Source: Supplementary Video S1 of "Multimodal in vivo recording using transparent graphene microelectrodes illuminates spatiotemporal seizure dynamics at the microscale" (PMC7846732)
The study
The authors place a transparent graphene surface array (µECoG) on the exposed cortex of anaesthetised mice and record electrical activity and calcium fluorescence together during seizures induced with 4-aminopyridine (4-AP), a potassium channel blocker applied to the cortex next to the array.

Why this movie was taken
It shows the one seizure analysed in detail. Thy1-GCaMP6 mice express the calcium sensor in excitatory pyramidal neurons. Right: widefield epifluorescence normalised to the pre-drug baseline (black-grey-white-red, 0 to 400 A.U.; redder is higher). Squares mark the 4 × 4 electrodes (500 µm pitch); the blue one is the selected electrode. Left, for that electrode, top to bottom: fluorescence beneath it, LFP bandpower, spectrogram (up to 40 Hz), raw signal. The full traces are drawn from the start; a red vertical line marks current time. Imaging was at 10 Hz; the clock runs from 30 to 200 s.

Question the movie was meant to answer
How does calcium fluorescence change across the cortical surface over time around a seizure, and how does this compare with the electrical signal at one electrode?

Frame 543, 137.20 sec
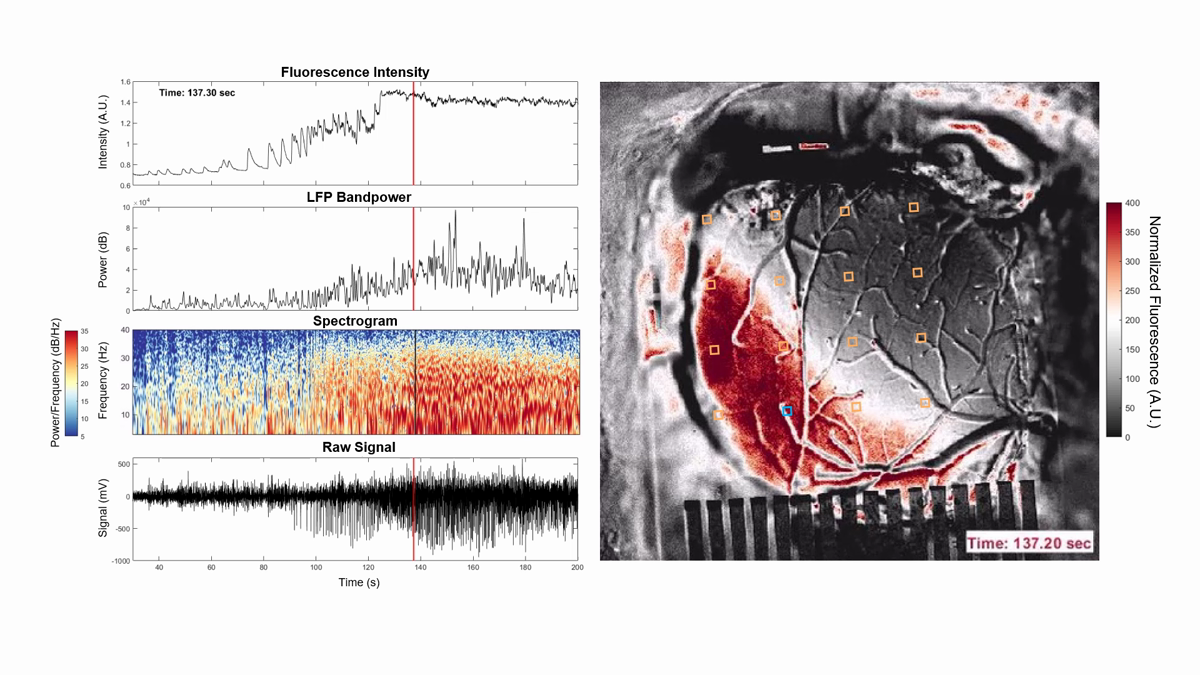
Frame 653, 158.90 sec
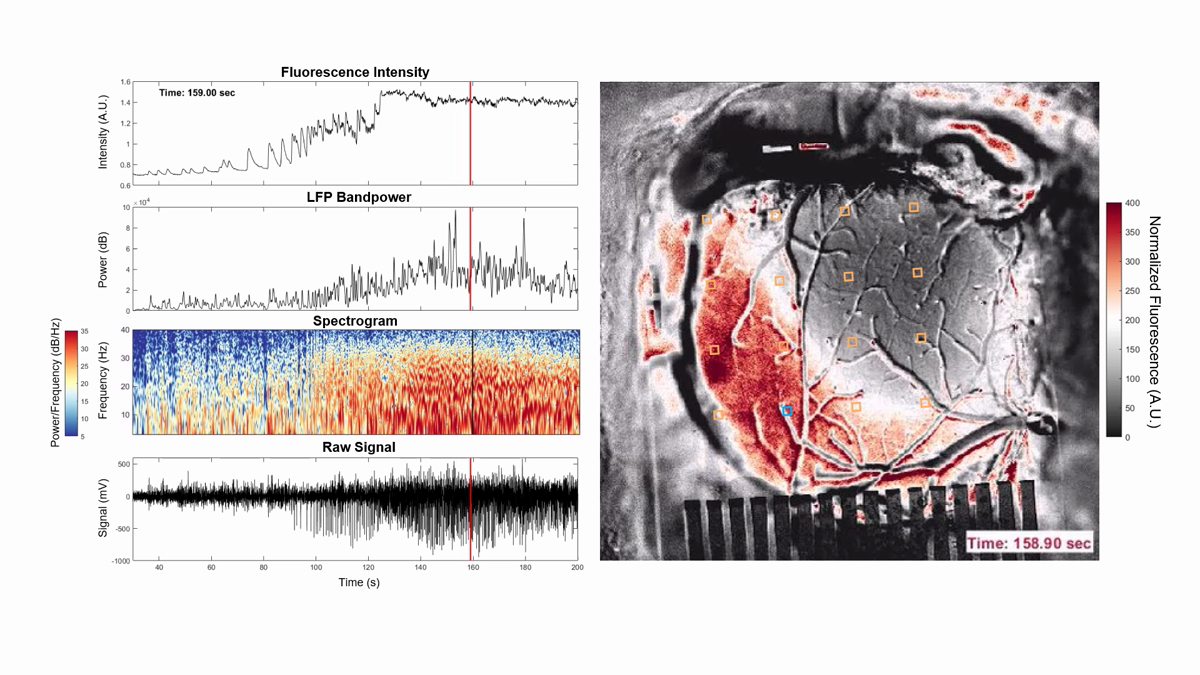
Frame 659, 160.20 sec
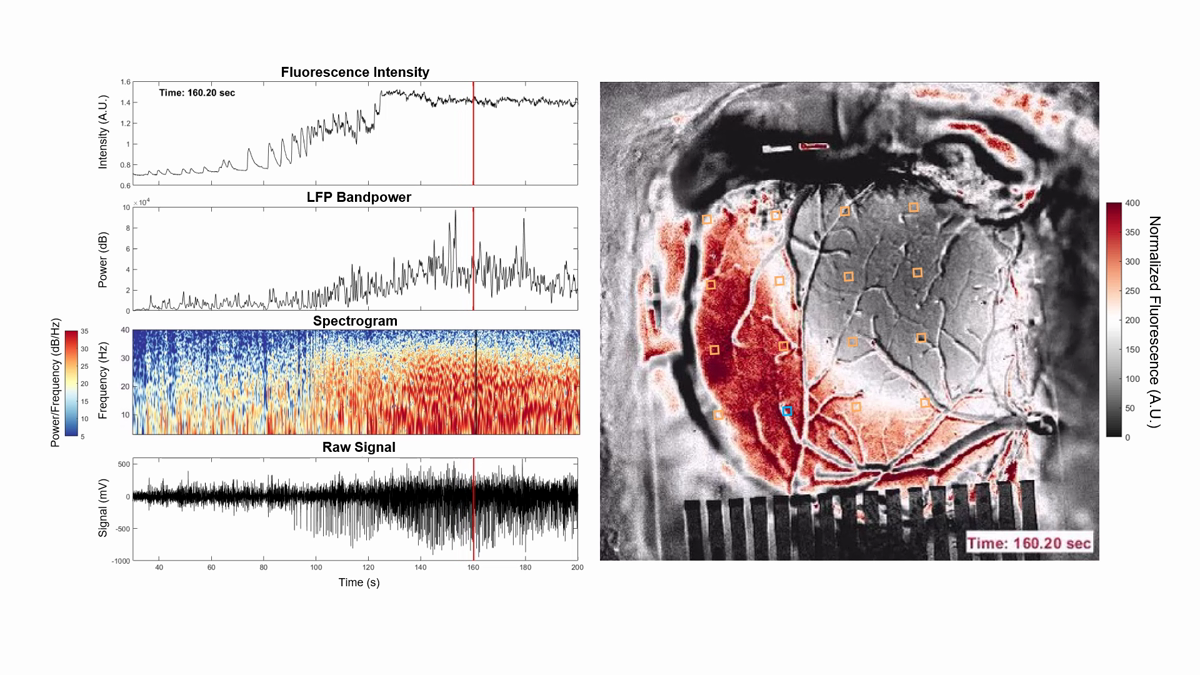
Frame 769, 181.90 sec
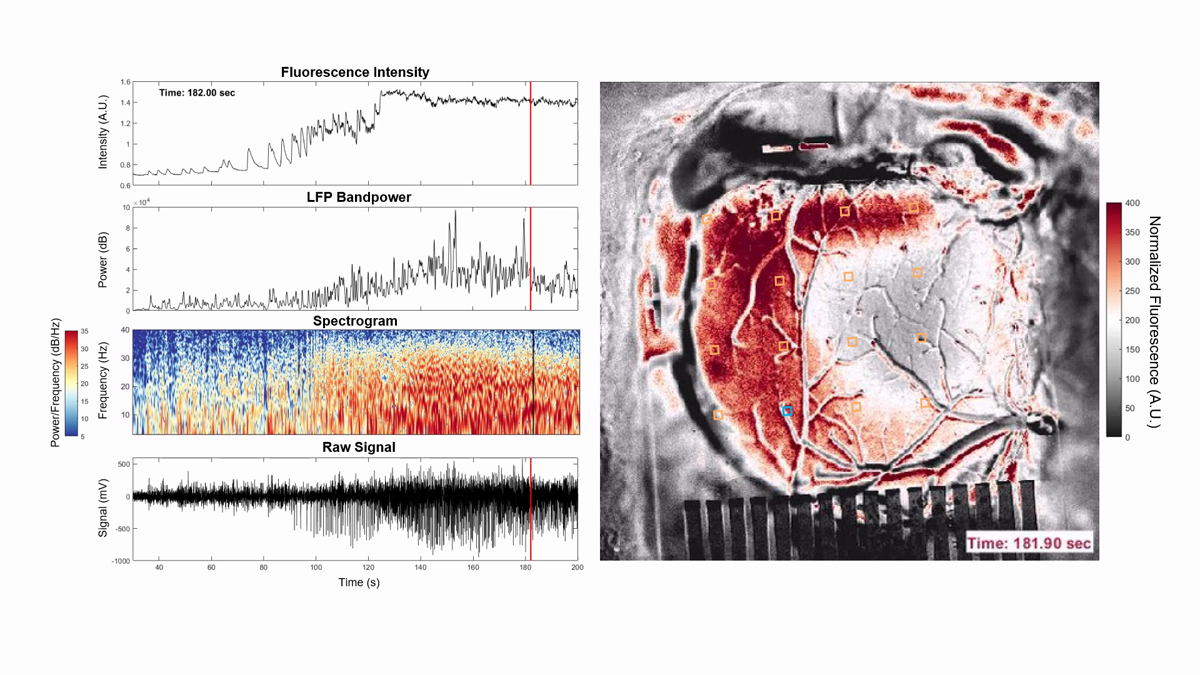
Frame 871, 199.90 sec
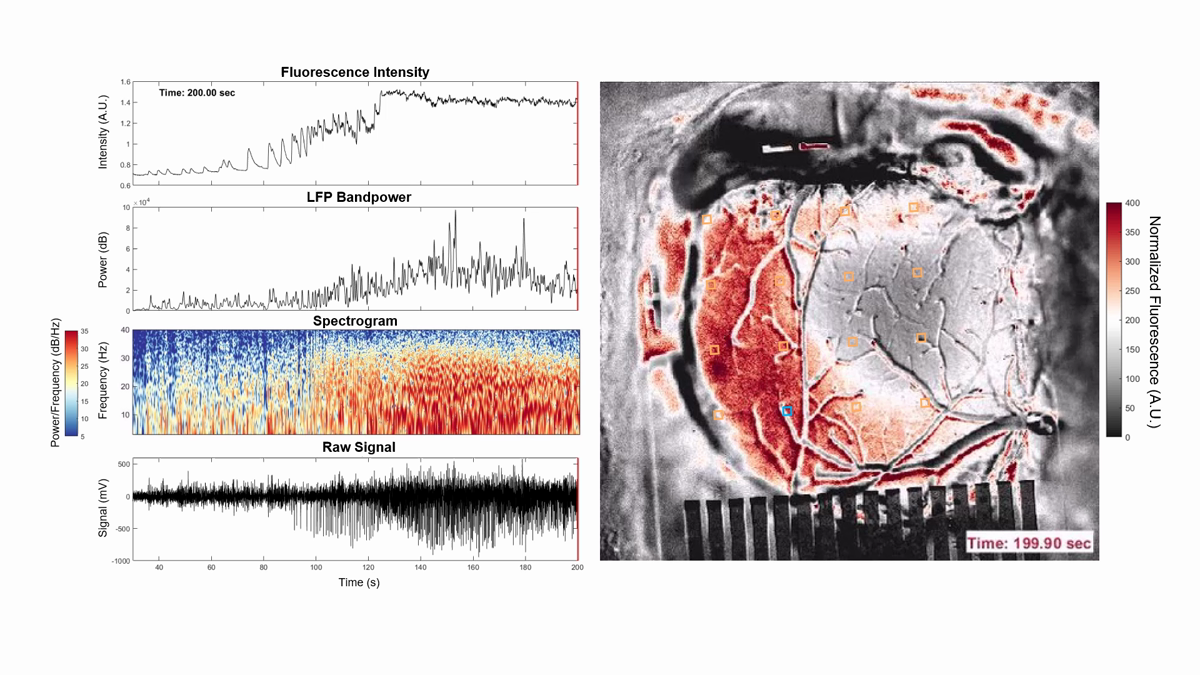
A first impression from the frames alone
A second hotspot seems to ignite at the upper corner and sends a limb back into cortex that is already seizing. Seen in frames: by 162.9–167.7 s the top of the outermost columns is more intense than the tissue linking it to the old focus. By 172.4–177.2 s near-ceiling signal extends along the upper margin and also down through the second row, between the outermost column and the large vessel. At about 182 s the outermost side is dimming while the strip by the vessel stays intense. The corner overlies a mottled patch present from the first frame. Inference: the late wave may start at a secondary initiation site (local drug, injury or weaker inhibition) and split into two limbs, one of which raises calcium further in cortex that was already elevated. Earlier notes described only the upper limb.

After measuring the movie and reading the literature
Late calcium surge peaks in an already-invaded corner
In one drug-induced seizure in mouse cortex, a slow front crept without a gap from the first focus to the upper corner, where calcium then surged for about 20 seconds. The surge travelled along the upper edge, but the apparent backward branch beside the large vessel rose almost all at once.

A local application of 4-AP started this seizure at the bottom left of the imaged cortex. The reader proposed that, two minutes later, the upper corner ignited as a second site and sent one limb along the upper margin and another back into seizing cortex. Two tests decide this: does arrival run smoothly from the old focus to the corner, and does the downward limb travel? Both came out against the reader, with reservations. The cause could not be tested: there is one seizure, no other movie, and no map of drug, inhibition or cortical area.

Arrival is ordered. In the outer column, all 352 sites crossed 200 and 250, later with distance from the old focus (rho 0.95 at both). Row by row, 31 of 31 steps at 200 and 29 of 31 at 250 were later or equal. So the corner was reached by one contiguous front before it surged.

The surge itself is real. The corner climbs from about 260 at 158 s to the display ceiling by 170 s and falls to 314 by 190 s, overtaking the bridge, which peaks near 338. At 330 the corner even leads the bridge, 163.8 against 165.5 s, and it is briefly an island. This is the best evidence for a local source or amplifier. The mottled patch itself is weaker and later.

Inside the strip beside the vessel, 87 of 105 unclipped sites have a median half-rise of 169.3 s and no order with distance (rho -0.07). The same measurement on equal lengths of the upper limb detects travel (rho 0.82 and 0.65), so the null result counts. Including the junction with the corner gives a weak downward delay (rho 0.40), and fixed brightness levels are reached later downwards because the rise shrinks with distance. Spread faster than about 1 mm/s would be missed. A single-time-course fit was equally good in both limbs and is no evidence either way.

Shared jumps near 160 and 169 s miss the encoder refresh frames. That they are array-wide discharges is inference. A milder overshoot followed recruitment in 144 of 236 old-core sites.

The paper plots the surge: trace f in Fig. 3b, two panels of Fig. 3c and a transient calcium factor in Fig. S6b. The passages I read do not discuss it. Secondary foci and standing-wave onsets are known in mouse visual cortex. What is left as new is the sequence in one seizure. I favour a contiguous front with a corner overshoot, at about 0.6.

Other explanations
1. Independent second ignition sending out two limbs. For: island above 330, corner leads the bridge at 330 (163.8 against 165.5 s), increment isochrones. Against: ordered arrival at 200 and 250; no measurable travel inside the strip. 0.15.
2. Contiguous front meeting a locally amplifying corner (a variant of the best explanation). For: corner/bridge ratio goes from 0.7 to about 1.2. Against: no test of drug, injury or inhibition; the mottled patch itself is weaker and later (180 at 160.6 s against 318 at the outer edge), but its gain may be distorted. 0.2 within the 0.6.
3. Fast downward spread. For: junction delay 2.8 s/mm; later fixed thresholds. Against: flat half-rise in 87 of 105 sites; 0.4 s sampling over 0.32 mm cannot exclude about 1 mm/s or faster. 0.1.
4. Spreading depolarisation. For: slow wave, calcium overshoot then decline. Against: about 10 mm/min is fast for it (established knowledge) and recordings in Fig. 3b and 6 show continuing discharges; no DC recording. 0.05.
5. Display, clipping or normalisation. For: baseline-scaled pixels, clip at 400, colour sticking near 180-200. Against: the paper's plotted trace f has the same peak. 0.05.
6. Blood volume or movement. Single-wavelength imaging cannot exclude a contribution. 0.05.

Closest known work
Nearest: PMC5550430 (opened by passages). Widefield calcium imaging of focal seizures in mouse visual cortex: standing-wave starts, then contiguous and homotopic spread with secondary foci. Same: secondary peaks and the travelling-or-standing question. Differs: picrotoxin, awake mice, second peak within about 100 ms at mapped homotopic sites; here tens of seconds later, after contiguous arrival, with no area map.
PMC11737237 (opened by passages): 4-AP seizures in S1 recruit network nodes over seconds; distant nodes, not a contiguous corner.
PMC11913739 (opened by passages): gradual neuronal recruitment at a 4-AP wavefront; two-photon; no comparable surge in the passages read.
PMC8044138 (opened by passages): topical 4-AP can trigger spreading depression, mostly near and sometimes far from the focus, suppressing the seizure; here discharges persist.
PMC8797236 (abstract only): slice ictal fronts at about 1 mm/s or less.
Left as new: only the ordering in this one seizure (contiguous arrival, corner overtaking its source, travelling upper limb, near-synchronous strip). Six searches, open-access titles and abstracts only.

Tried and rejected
First colour inversion sampled the bar's edge; redone. A check returned nothing; rerun. Cross-correlation lags in the upper limb were erratic (0-8 s, one negative), so lags near 0 in the strip are weak evidence and are not relied on. Rank-1 fit rejected as evidence: it is as high in the travelling limb. Strip half-rise at x=168 is scattered (165.3-169.3 s) and x=186 has early values (164.1-164.5 s) at y=112-118 beside a vessel. Strip quarter- and three-quarter-rise slopes are -3.9 and -2.8 s/mm (rho -0.13, -0.16), giving no downward order. Clipping removed 18 of 105 strip sites and 68 of 300 upper sites, mostly nearest the corner, and biases corner timing early. My earlier statement about encoder refreshes was untested; now counted. A +15 corner jump at 197.8 s, near the repeated end frames, is ignored.

